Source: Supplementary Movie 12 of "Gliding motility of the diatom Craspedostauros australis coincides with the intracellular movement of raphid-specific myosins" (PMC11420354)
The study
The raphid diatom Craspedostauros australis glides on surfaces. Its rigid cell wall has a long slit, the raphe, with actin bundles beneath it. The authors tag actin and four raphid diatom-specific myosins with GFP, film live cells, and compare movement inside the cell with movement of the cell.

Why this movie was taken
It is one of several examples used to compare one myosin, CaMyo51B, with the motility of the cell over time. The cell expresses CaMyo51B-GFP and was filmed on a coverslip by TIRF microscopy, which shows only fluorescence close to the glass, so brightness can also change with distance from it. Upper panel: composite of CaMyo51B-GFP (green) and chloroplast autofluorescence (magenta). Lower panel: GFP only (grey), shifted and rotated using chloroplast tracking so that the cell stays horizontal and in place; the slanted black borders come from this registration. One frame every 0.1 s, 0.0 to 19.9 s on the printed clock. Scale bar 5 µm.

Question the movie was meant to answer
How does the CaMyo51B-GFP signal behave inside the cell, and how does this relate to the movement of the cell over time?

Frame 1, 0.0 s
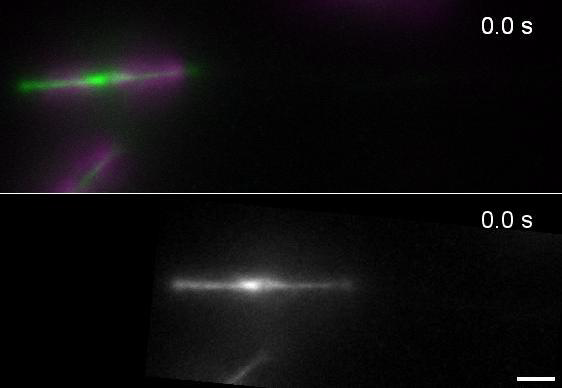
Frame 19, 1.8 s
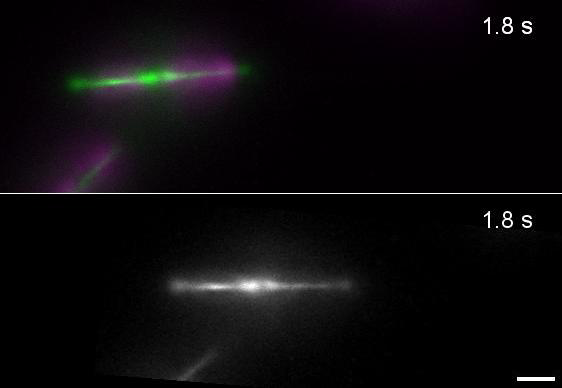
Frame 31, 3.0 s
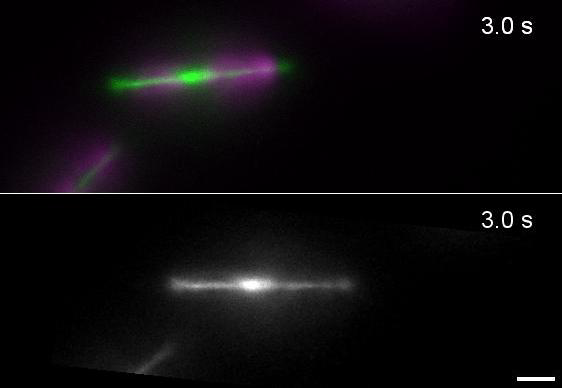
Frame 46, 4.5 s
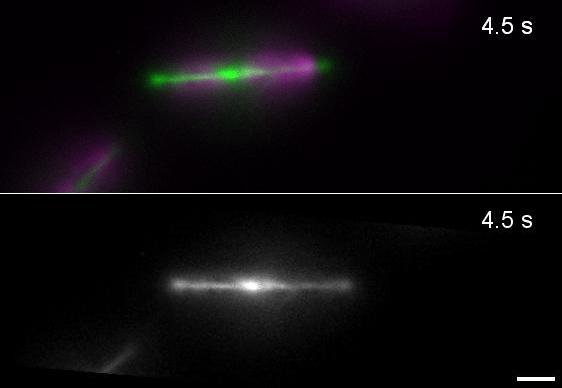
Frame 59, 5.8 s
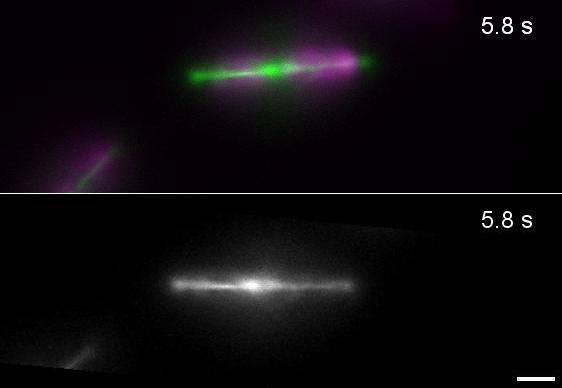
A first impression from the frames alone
The speed gradient along the cell belongs to heading, not to a particular half. Seen in frames (notes): before the reversal, patches run at about 7-8 µm/s near the leading pole, 4-5 µm/s just ahead of mid-cell and about 3 µm/s behind it. After the reversal the formerly slow half carries the faster stream and the formerly fast half the slower one. A fixed structural difference between the halves would not swap. Inference: load differs between branches (unloaded near the leading pole, loaded behind mid-cell), or crowding slows motors downstream. Leading patches that outrun the cell must move rearward over the glass, so they cannot all be held by fixed strands.

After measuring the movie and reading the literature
Diatom motor proteins slow after the cell's front
In one gliding diatom filmed through one reversal, clusters of a motor protein ran backwards at about 9 µm/s near the front and slowed to about 3-4 µm/s by the middle, and after the cell turned back the faster zone was at the other end; why they slow is not known.

Raphid diatoms are thought to glide by myosins that walk rearward under the raphe while gripping strands stuck to the glass. A gripping motor would stand still over the glass, moving back in the cell as fast as the cell moves forward. The source paper reports CaMyo51B spots at about twice cell speed and calls their speeds nearly constant.

Two limits come first. The exchange of fast and slow ends on reversal was seen in one cell and one reversal; none of the five other movies opened reverses. And no movie here shows contact sites or force, so the cause is untested.

What is seen: the streaks bend. Before reversal, patches run at about 9 µm/s near the leading pole, drop to 4-4.5 within the leading branch, and run near 3.5 in the trailing branch. Afterwards, in frames 151-200, all five compared positions exchange roles, for example 3.4 to 7.4 and 9.2 to 3.8 µm/s. Re-registering the raw upper panel gives the same picture except at the outermost position. The weak fast zone exceeds every frame shuffle, and fitted single patches slow in 13 of 15 cases before and 5 of 6 after. Shortly after the turn the swap is not yet resolved, and an early tracing method did not show it.

Three of three other CaMyo51B cells have a faster front than middle in at least one period, though one also shows a trailing tip as fast as the front. CaMyo51C is unresolved and CaMyo51D shows only a small change.

What is inferred: the slow zone lies near the cell's own speed, within about 26% in six of eight other gliding windows but 39-67% above it in Movie 11. A glass-fixed map explains half of patch variance there and 11% at the front, with best fit slightly off exact locking. That suits free motors in front and engaged motors behind. Yet patches drift on after a cell stops, and in Fig. 6b CaMyo51D streaks appear to slow inward from both apices, which suits slowing with distance from the entry apex, or crowding. Brightness shifts in the direction crowding predicts, but too little.

The reader was right about the gradient and its exchange of ends. 'Heading' should be narrowed to 'direction of motor travel', since the two cannot be separated here. Fig. 5c plots the bends without comment; a 2026 contact-site study in this species does not report myosin speed in the passages read. Imaging myosin and contact sites together over many reversals would decide.

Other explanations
1) Crowding or simple slowing with distance from the entry apex (35%). For: trailing/leading brightness is 2.0 before and 0.94-1.19 after, the expected direction; Fig. 6b by eye. Against: flux balance needs about 0.5 after; speed in 51B rises again at the trailing tip in some windows. TIRF height and a one-frame dimming at frame 121 confound brightness, so not decided.
2) Fixed difference between halves, or projection of the curved valve (5%). Against: same positions exchange speeds, 5 of 5. A symmetric shape effect could still contribute to the tip rise.
3) Pattern fixed to the glass, or channel cross-talk, in the slow zone (10%). For: weak magenta motion near cell speed that also changes sign on reversal (r about 0.13-0.33). Against: GFP r 0.6-0.8, no second peak at cell speed in the front zone, patches move on after a stop in Movie 11. It could not explain the fast front.
4) Local regulation or two motor populations (10%). Bent single traces (13/15, 5/6) disfavour separate populations, not regulation.
5) Measurement bias: not supported by injections, shuffles and the second registration.

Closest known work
Nearest opened: PMC11420354 (source). Same data, opposite motion of myosin and cell, half-cell mean speeds, reversal of myosin direction. Left as new: speed depends on position within the leading branch, and that profile changes ends on reversal in this cell.
PMC13056149 (opened, passages and discussion): same species; contact of one or both raphe branches switches and often accompanies reversal; no myosin speed in what I read. It warns that traction sites may differ from contact sites.
Abstract only, not opened: PMC11962607 (raphe shape and tracks), PMC3679542 (Chlamydomonas IFT trains pause on adhesion and pull the cell), PMC12884444 (sporozoite traction). A similar speed profile could exist in older diatom bead work outside the open collection.

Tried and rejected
Dynamic-programming tracing: unstable; front faster than middle in 2 of 5 traces before and 0 of 4 after, which goes against the reading; replaced by two-speed fits with a wrong-direction null, which agree with the correlation profiles. Long-lag smoothing lost the fast zone after reversal. First upper-panel registration gave a weak swap; the improved one recovered it except at x=207. Flux from brightness: right direction, wrong size. Magenta test of fixed patterns: ambiguous. Stationary periods gave no coherent speed, as they should. Six literature searches found no such gradient.

